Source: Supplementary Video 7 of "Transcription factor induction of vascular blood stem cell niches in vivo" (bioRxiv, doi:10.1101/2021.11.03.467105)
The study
The authors study which transcription factors control gene expression in the endothelial cells of the blood stem cell niche of zebrafish embryos, the caudal hematopoietic tissue (CHT) in the tail. They inject one-cell embryos with DNA constructs encoding candidate factors and examine vessels and blood cells later.

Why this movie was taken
It belongs to the overexpression tests. One 72 hpf embryo, injected at the one-cell stage with ETV2, SOX7 and Nr2f2 under the ubiquitous ubi promoter, is filmed live. Green: mrc1a 125bp:GFP, an enhancer reporter normally enriched in CHT endothelial cells. Magenta: mpeg1:mCherry, marking macrophages. The grey background is probably transmitted light (not stated). Single panel; the red arrow marks a site chosen by the authors. Frames are 90 s apart for 2 h 15 min; no clock is printed. Scale bar 30 µm. No uninjected control is shown.

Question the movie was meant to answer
Where are the macrophages relative to the GFP-positive cells, at the arrow and elsewhere, and how does this change over time?

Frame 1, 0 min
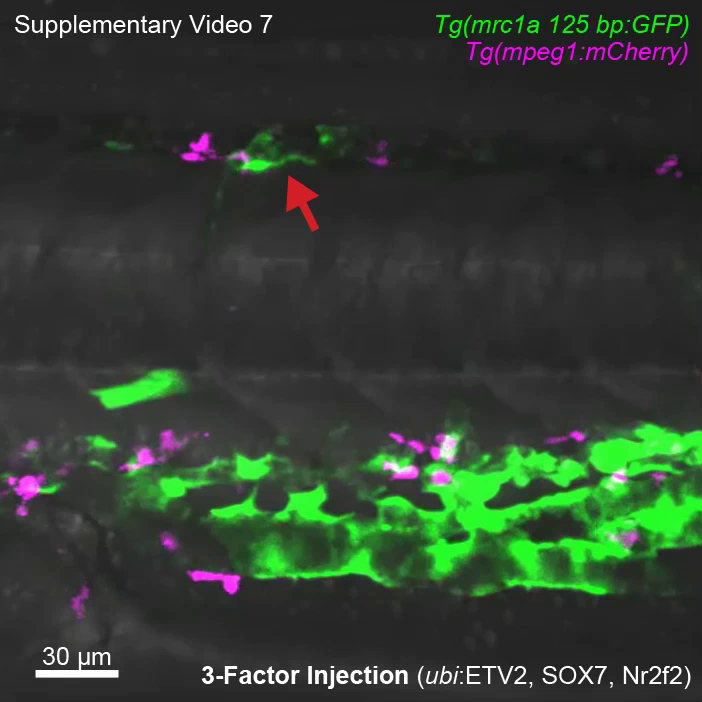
The caudal hematopoietic tissue is a venous plexus in the ventral tail, where blood stem cells lodge in pockets formed by endothelial cells and macrophages patrol in and around the vessels. ETV2 is an Ets factor that drives endothelial fate, SOX7 is a SoxF vascular factor, and Nr2f2 favours venous identity. Driving all three from the ubi promoter tests whether they can switch on the niche enhancer outside its usual home. Injected DNA is normally inherited mosaically, so scattered responding cells would be expected.

At the start, mrc1a:GFP is strong in the plexus, whose endothelial cells enclose unlabelled spaces, probably lumens and blood cell pockets. A separate GFP-positive cluster lies far dorsally at the arrow, near the level of the dorsal longitudinal vessel, with a thin process and a faint strand running ventrally, perhaps along an intersegmental vessel. The blunt-ended oblique cell above the plexus is probably a muscle fibre, so reporter activity alone does not prove endothelial identity.

Macrophages gather along the dorsal plexus and its near end, and a few lie dorsally. One overlaps the arrowed cluster and another sits beside it. Overlap could mean contact, engulfed GFP or cells at different depths; later movement should help distinguish these.

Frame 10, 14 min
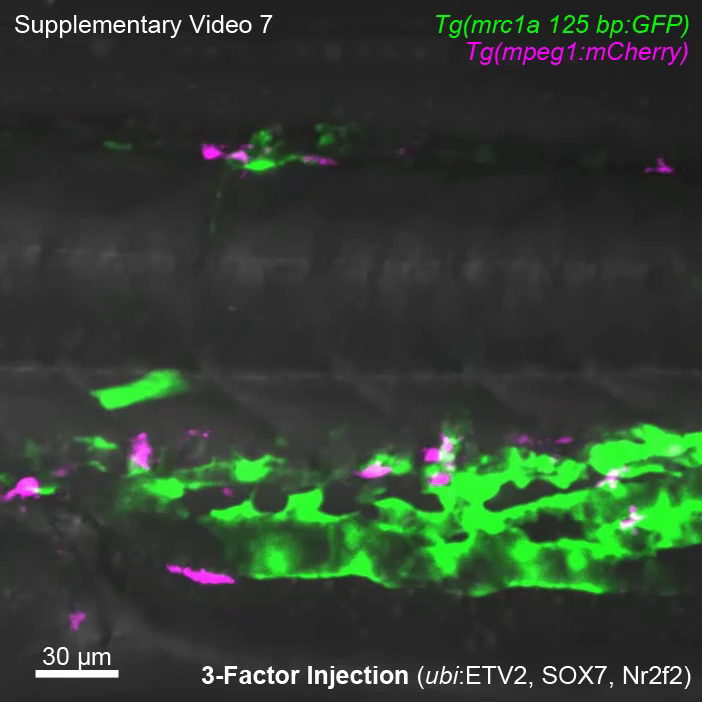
Macrophages are closing in on the arrowed dorsal cluster from both sides while its GFP-positive cells stay in place. The macrophage beyond the thin process moves quickly toward it in the first 3 minutes, roughly 10 µm or more, leaving a faint trailing fragment or second cell behind. It then slows at the tip and stretches out, overlapping the process by 14 min. This slowing would fit contact or adhesion, though the cell could simply be following the same vessel or tissue plane.

On the other side, the neighbouring macrophage rounds up and narrows the gap. The macrophage overlapping the cluster stays throughout, so a chance crossing is less likely, but depth remains unresolved. The cluster keeps its shape, and nothing shows GFP being engulfed.

In the CHT the endothelial network is stable. Some macrophages stay against its dorsal edge, while one at the ventral edge contracts and then elongates, as patrolling cells do. Macrophages are therefore active at both sites, and recruitment specific to the cluster is not yet shown.

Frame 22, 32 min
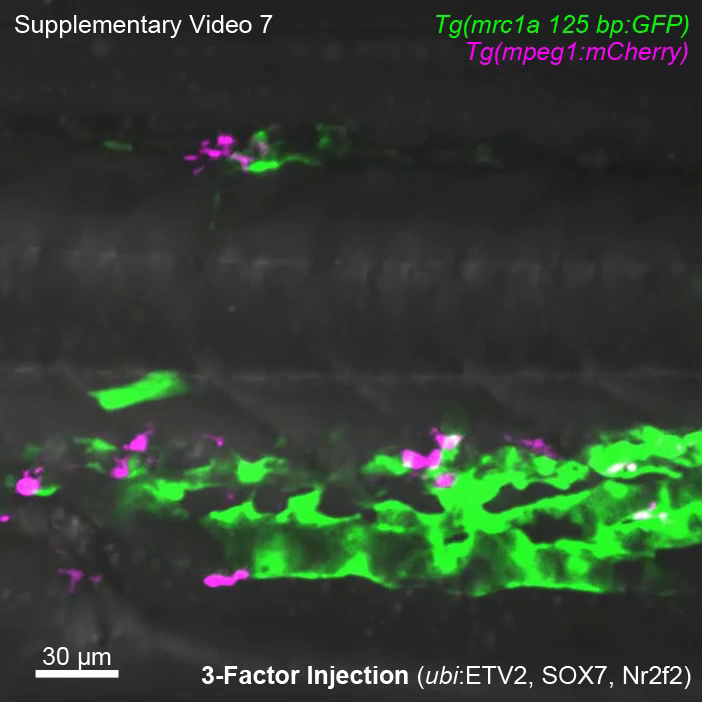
The contact on the process side of the arrowed cluster proves mobile and short-lived. The macrophage there slides inward along the process, about 10 µm between 14 and 25 min, shrinks to a small spot beside the brightest GFP-positive body by 25 min, and is no longer seen at 27 min; it may have moved among the cells or out of focus. The GFP-positive process persists, so stable adhesion now looks less likely, whereas the process may guide crawling. On the opposite side, the macrophage material spreads into several branches by 32 min while still touching the cluster, as in probing, though overlapping cells are possible. Some mCherry still overlaps the cluster, but no GFP is seen being carried away.

Farther along the dorsal level, another macrophage moves away and leaves the field, arguing against a general draw toward the arrow.

In the CHT, the ventral-edge macrophage retracts its rear and extends a front to the plexus wall. A dorsal-edge macrophage glides along the endothelium to join neighbours, while another separates into two bodies, perhaps cells that had overlapped. Macrophages thus patrol a stable endothelial scaffold.

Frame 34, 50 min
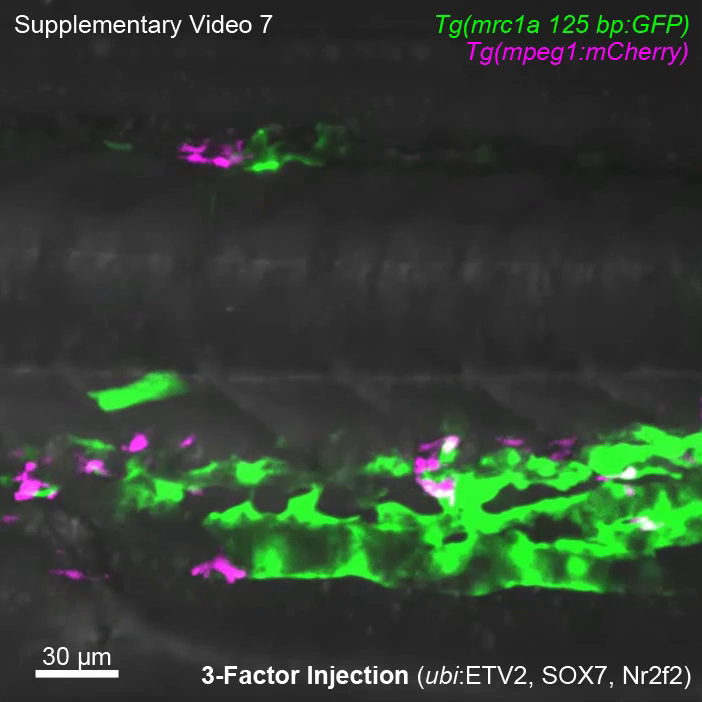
At the arrowed cluster, the macrophages keep reshaping beside GFP-positive cells that stay in place. The branched macrophage material compacts by 38 min, sends a strand across the cluster's edge around 40 min, then stretches away along the dorsal level before shortening again, still touching, by 50 min. Most of the mCherry that had overlapped the cluster is gone, probably because that cell or protrusion shifted to the same side. This weakens the idea of a fixed overlap, but supports repeated contact at one border. No GFP visibly leaves with the macrophages, so there is still no sign of engulfment.

In the CHT, a macrophage in the dorsal-edge group pushes ventrally from about 40 min, rounds up in an unlabelled pocket by 46 min, and meets or overlaps its neighbour against the endothelial wall by 50 min. The ventral-edge macrophage branches, briefly reaches along the plexus wall at 46 min, then pulls back. Both sites therefore show surface probing, with the endothelial scaffold holding its shape.

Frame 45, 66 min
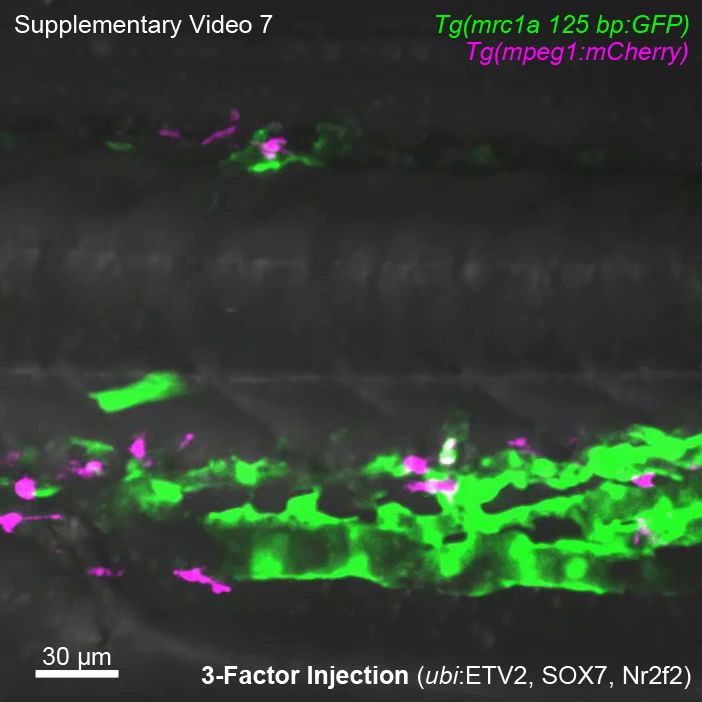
A macrophage now moves its body into the arrowed GFP-positive cluster. Macrophage material beside the cluster arches and branches until about 57 min, condenses against its border by 60 min, then its main body advances roughly 10 µm in the last 3 minutes and overlaps the cluster. Two thin mCherry pieces remain behind, either a stretched second macrophage or trailing material. This fits probing followed by body translocation, and shows that overlap can return after being lost. The GFP-positive cells largely keep their shape, so the macrophage probably lies against or between them; depth and engulfment remain unresolved.

In the CHT, macrophages also alternate between rounding and stretching. The dorsal-edge group spreads into separate bodies, one elongating across its pocket toward the endothelium. The ventral-edge macrophage rounds up, then draws back from the plexus wall. Another macrophage enters at the plexus's near end and extends a thin protrusion of about 15 µm by 66 min. Such exploration is thus common to both sites.

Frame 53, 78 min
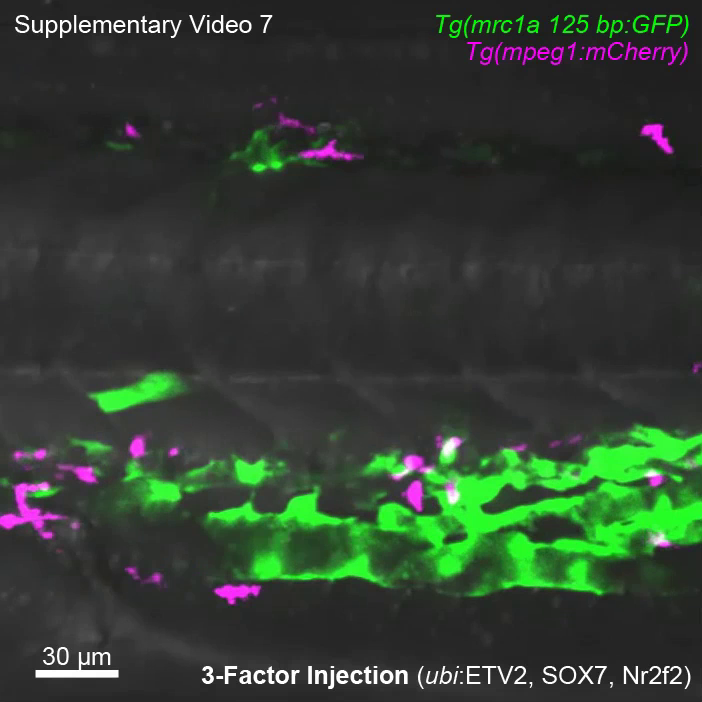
The macrophage inside the arrowed cluster passes through or across it rather than staying, and the cluster's brightest GFP-positive body pinches as it does so. Between 66 and 69 min this single spindle narrows at its middle into two lobes about 6 µm apart, joined by a dimmer bridge, and stays that way to 78 min. The macrophage may have pressed on it, or the cell may be reshaping itself; the muscle-like cell does not change, so lost focus is unlikely. The macrophage shifts to the process side by about 70-72 min, then elongates along the process, covering roughly 20 µm in 12 minutes, a plausible crawling speed, with no GFP visibly carried off. Of the two thin mCherry pieces behind it, one follows over the cluster's dorsal border; the other drifts away toward a small separate GFP-positive patch, so at least the latter is probably a separate cell. From 70 min another macrophage enters at the dorsal level and advances, but remains about 100 µm away, too far to show attraction.

In the CHT, the macrophage stretched across its pocket rounds up, then re-elongates away from the endothelial wall. At the plexus's near end, a rounded macrophage branches from about 74 min and reaches its neighbour by 78 min. The ventral-edge macrophage advances beneath the plexus and compacts. The endothelial scaffold holds.

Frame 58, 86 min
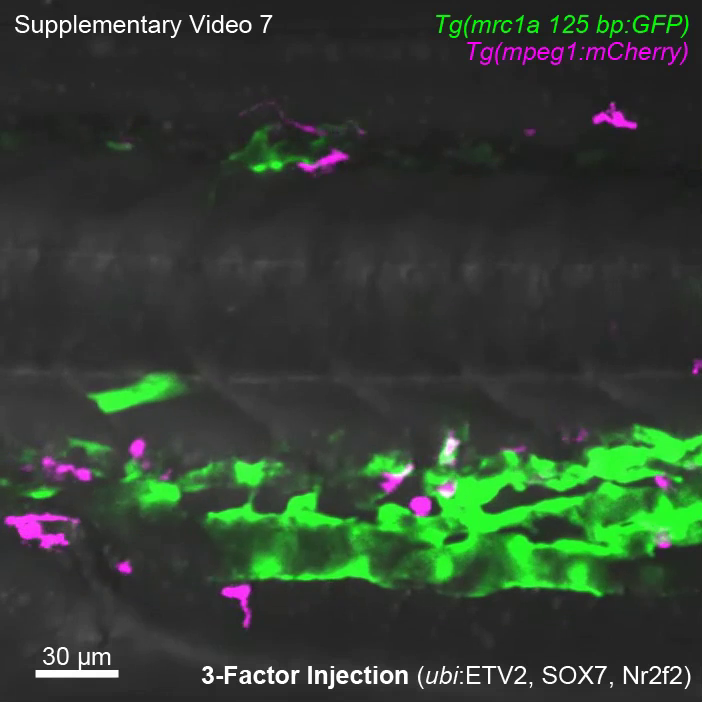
The macrophage that crossed the arrowed cluster now stays in contact with, or close beside, its GFP-positive process instead of leaving. It withdraws its far end from about 82 min and shortens toward the cluster by 86 min, so the previous crossing was not a departure. Dorsally, a fine strand now runs from the mCherry piece on the cluster's border to faint spots just beyond it, as if one macrophage were thinly stretched there. The piece that drifted away is not part of this strand: it reaches the small separate GFP-positive patch and fades there from about 81 min. The cluster's two-lobed GFP-positive body holds its form, with no visible uptake. The distant dorsal macrophage crawls about 15 µm closer, still roughly 90 µm short; this direction alone does not show attraction.

In the CHT, the pocket macrophage rounds up by 84 min and settles near the endothelial wall. At the plexus's near end, the branched macrophage retracts the arm that reached its neighbour and spreads along another axis. The ventral-edge macrophage extends a process about 12 µm away from the plexus, probably exploring the surrounding tissue. Contacts are therefore remade at both sites around a stable endothelium.

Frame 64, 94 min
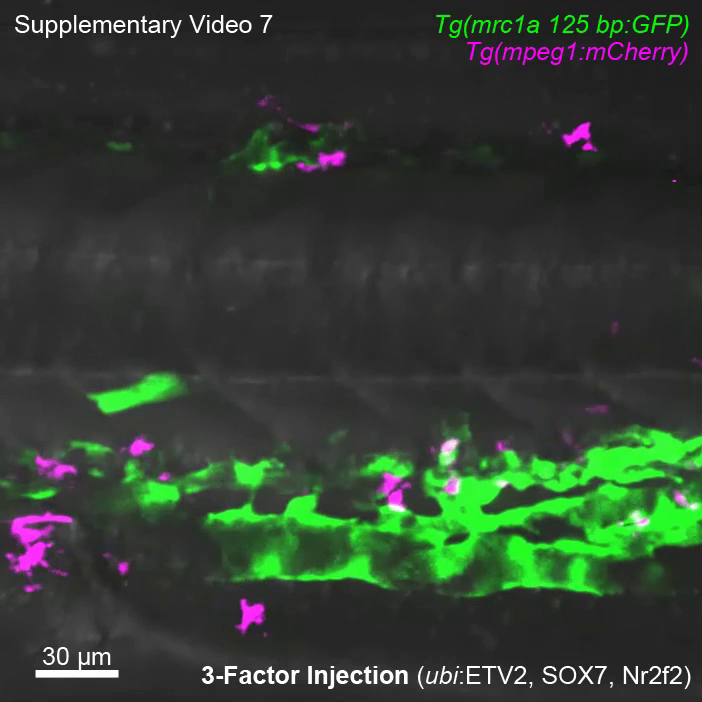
The macrophage on the arrowed cluster's GFP-positive process stays there and draws into a lobed body, so this contact has outlasted the earlier ones on that side. Dorsally, the fine strand fades by 94 min, leaving an end spot and the piece at the cluster's border. This could be one macrophage retracting or thinning, or two cells. The GFP-positive cells keep their shape, including the two-lobed body, with no visible uptake. The distant dorsal macrophage crawls another 15 µm closer, to within about 80 µm, still too far to distinguish attraction from following the dorsal vessel.

In the CHT, the ventral-edge macrophage pours its body into its former process by 92 min, shifting about 7 µm farther from the plexus, so that process became its leading edge. The pocket macrophage elongates and meets its neighbour by 90-92 min, making its earlier settling brief. At the near end, one macrophage portion holds a straight bar while another reaches ventrally about 18 µm and branches, probably two overlapping cells. The endothelium stays stable.

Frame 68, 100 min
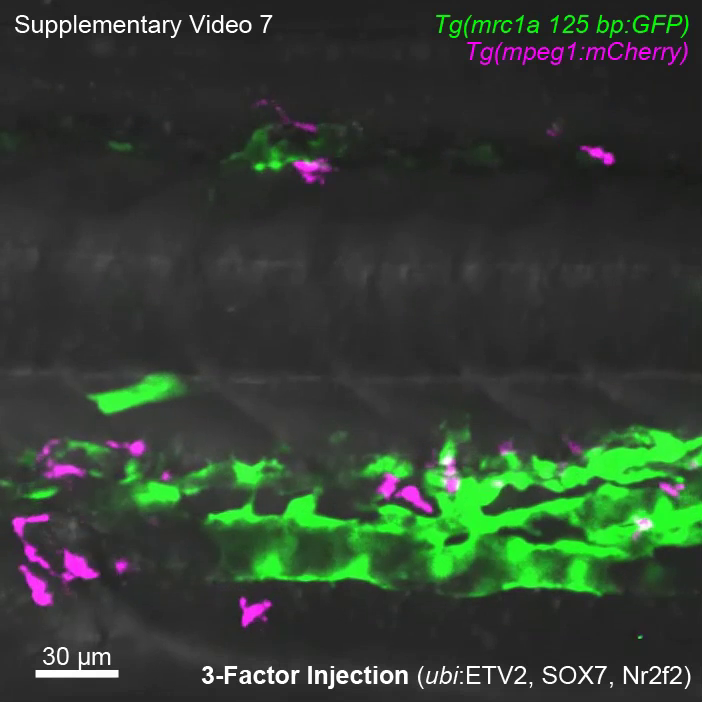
The macrophage on the arrowed cluster's GFP-positive process keeps its contact but reshapes it, withdrawing its far end from about 98 min and bunching against the cluster by 100 min with short ventral lobes. GFP-positive cells stay put, with no visible uptake. The dorsal strand is faintly visible again, which favours one thinly stretched macrophage over two cells. The distant dorsal macrophage turns back, shifting roughly 10 µm away and ventrally, mostly after 98 min. It does not take along the faint mCherry piece that has lain just ahead of it since about 86 min, so that piece is probably a separate cell or a shed fragment. Its earlier approach was therefore more likely wandering than sustained attraction.

In the CHT, the macrophage mass at the plexus's near end resolves into separate bodies, supporting the guess of overlapping cells. One portion sends a thin arm toward the plexus by 98 min, then fills its leading end by 100 min while its rear thins, as in protrusion-led crawling. The pocket macrophage parts from its neighbour and stretches toward the endothelial wall. The ventral-edge macrophage only remodels its arms, and the endothelium stays stable.

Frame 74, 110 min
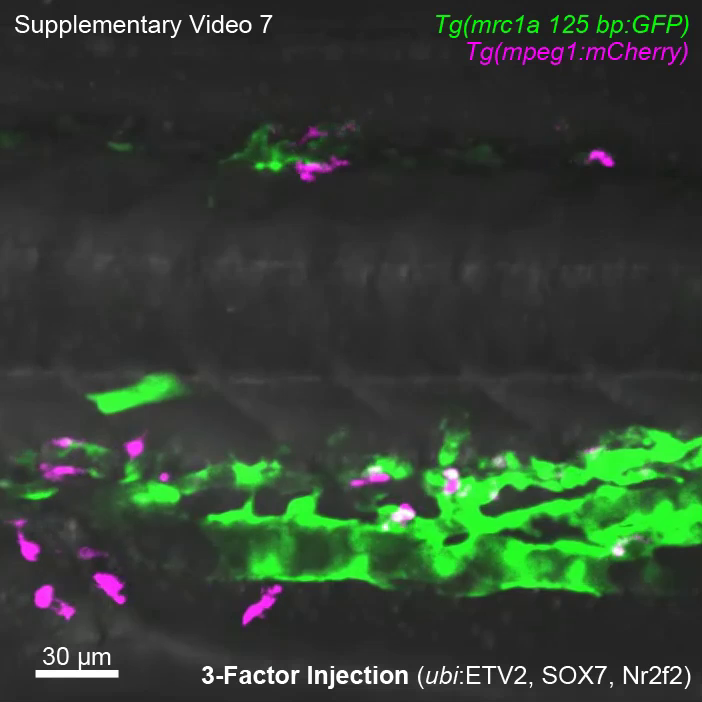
The macrophages at the arrowed cluster stay against GFP-positive cells but swap which parts of themselves extend. The dorsal strand withdraws from its far end by about 105 min, and short branches then appear at the cluster's opposite end. This supports one stretched macrophage pulling in its rear and reorienting. The macrophage on the process re-extends along it from 106-108 min, so its bunching was not withdrawal. The GFP-positive cells hold position, but in the two-lobed body the lobe away from the process shrinks to about 7 µm², from 12-13 µm² before, while the other keeps its size. No macrophage touches the shrinking lobe, so retraction is likelier than visible uptake. The distant dorsal macrophage merely compacts.

In the CHT, one pocket macrophage rounds up against the endothelial wall by 105 min while its neighbour elongates toward the dorsal endothelium. mCherry-GFP overlap strengthens at several plexus sites around then, so a slight focus change may contribute. At the near end, a long arm retracts, a rounded body separates, and another macrophage crawls about 14 µm, mainly toward the plexus. The ventral-edge macrophage exchanges its branches for one axis, its tip reaching back nearly to the plexus wall, as in reversible patrolling.

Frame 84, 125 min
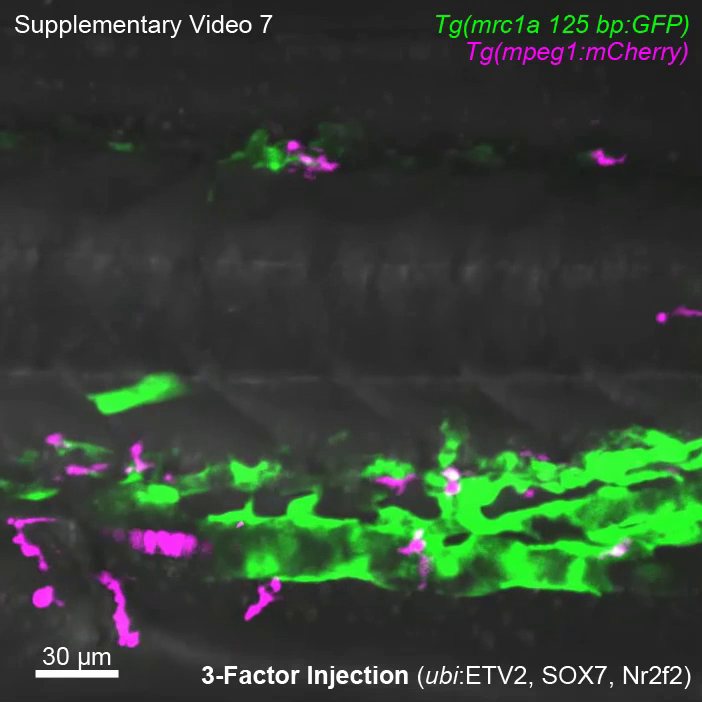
At the arrowed cluster, the GFP-positive body loses one of its two lobes. The lobe away from the process dwindles from about 7 µm² at 111 min to a trace by 120 min, while its partner and the muscle-like cell keep their brightness. General bleaching or focus loss is therefore unlikely; the cell may have withdrawn this end, or shed or lost it. No macrophage lies over the vanishing lobe, so uptake is not visible. Instead, the two macrophage portions gather on the process side. The dorsal one withdraws its branches and rounds up by 125 min, while the one on the process shifts inward and overlaps it more. The distant dorsal macrophage drifts about 9 µm away and returns, and another enters the trunk between the two sites by 120 min, crawls about 8 µm, then stalls.

In the CHT, a striped mCherry body appears only at 125 min in the unlabelled channel leading into the plexus. It is probably one macrophage-lineage cell carried through the vein, recorded repeatedly as successive optical slices were taken. A pocket macrophage stretches along the endothelium at 117 min, moves about 10 µm ventrally, and sends a process across the vessel. Near the ventral edge, one macrophage elongates to about 28 µm by 120 min, perhaps joined by a fainter neighbour. The endothelium remains stable.

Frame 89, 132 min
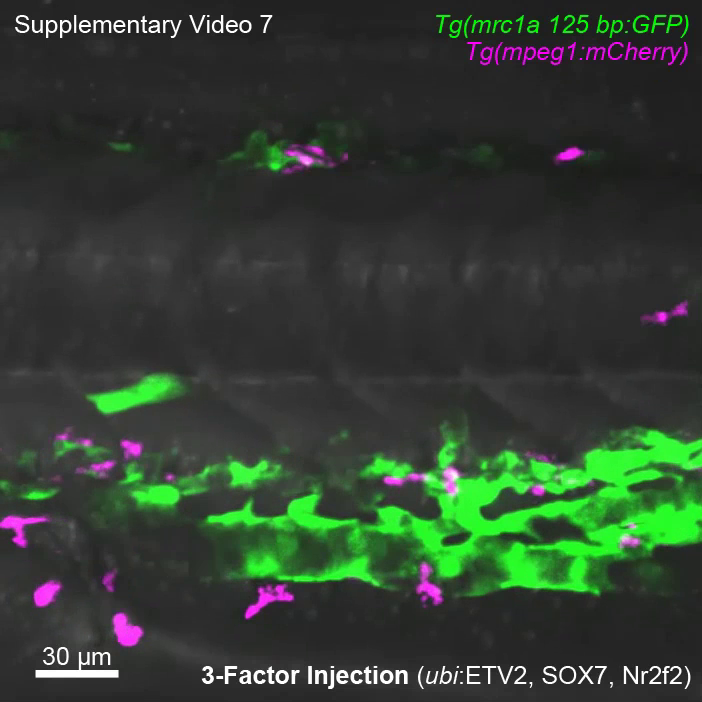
The macrophages at the arrowed cluster tighten their contact with its GFP-positive cells. The rounded dorsal portion flattens from about 129 min, and by 132 min both portions lie as narrow, nearly parallel strands along the cluster, overlapping it more. This fits spreading over or between the cells, although depth is unresolved; the GFP-positive cells stay put with no visible uptake. The distant dorsal macrophage stretches, then compacts roughly 14 µm closer, still about 80 µm away. Its earlier retreat makes this renewed approach weak evidence for attraction.

In the CHT, the striped mCherry body is gone by 126 min, supporting a cell carried by flow. The macrophage spanning the vessel pours its body into its ventral process, moving about 14 µm to the plexus's ventral edge. A dorsal-edge macrophage extends an arm toward its neighbour, and the ventral-edge one branches along the plexus wall. The 28 µm macrophage compacts at its far end, leaving a small separate piece: probably the fainter neighbour, or a shed fragment. The endothelium stays stable.

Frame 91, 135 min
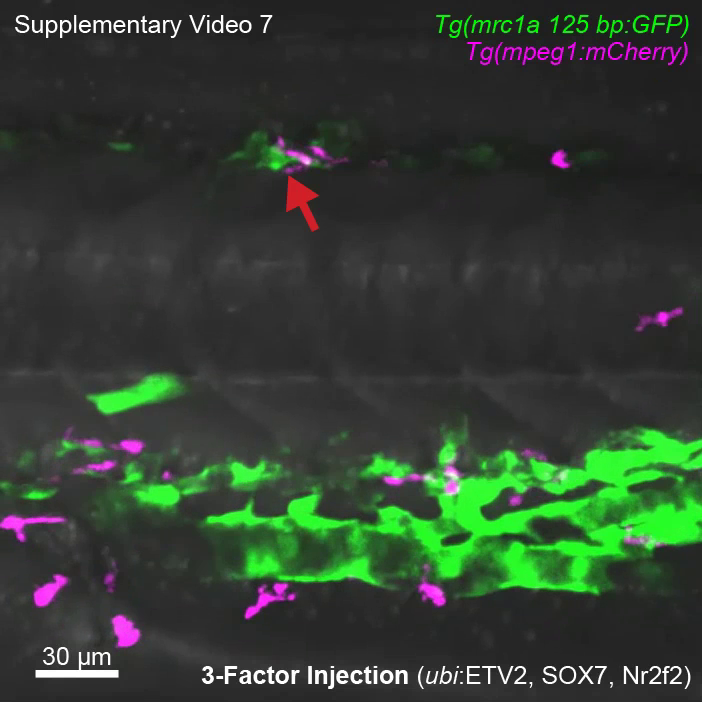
The macrophages at the arrowed cluster stay engaged with its GFP-positive cells to the end of the movie. Their parallel strands still overlap the cells, and by 135 min one sends a short tip dorsally across the cluster's border. A faint mCherry piece appears about 11 µm beyond the process, perhaps a thin extension or another cell. The GFP-positive cells, whose brightest body is now a single rounded lobe, keep their place without visible uptake. The distant dorsal macrophage rounds up barely 3-4 µm closer.

In the CHT, a small macrophage body shifts about 9 µm through an unlabelled space after 134 min, by fast crawling or perhaps a nudge from flow. Another flattens along the endothelium, a ventral-edge macrophage withdraws its arm from the plexus wall, and one at the near end extends about 6 µm toward the plexus.

Over 135 min, macrophages repeatedly touched and remodelled against GFP-positive cells at both sites. The plexus kept its layout, while the ectopic cluster stayed in place but pinched and lost part of its brightest body. The ectopic cluster thus shares this niche-like association, but without an uninjected control or resolved depth, the movie cannot show that the factors recruited them.

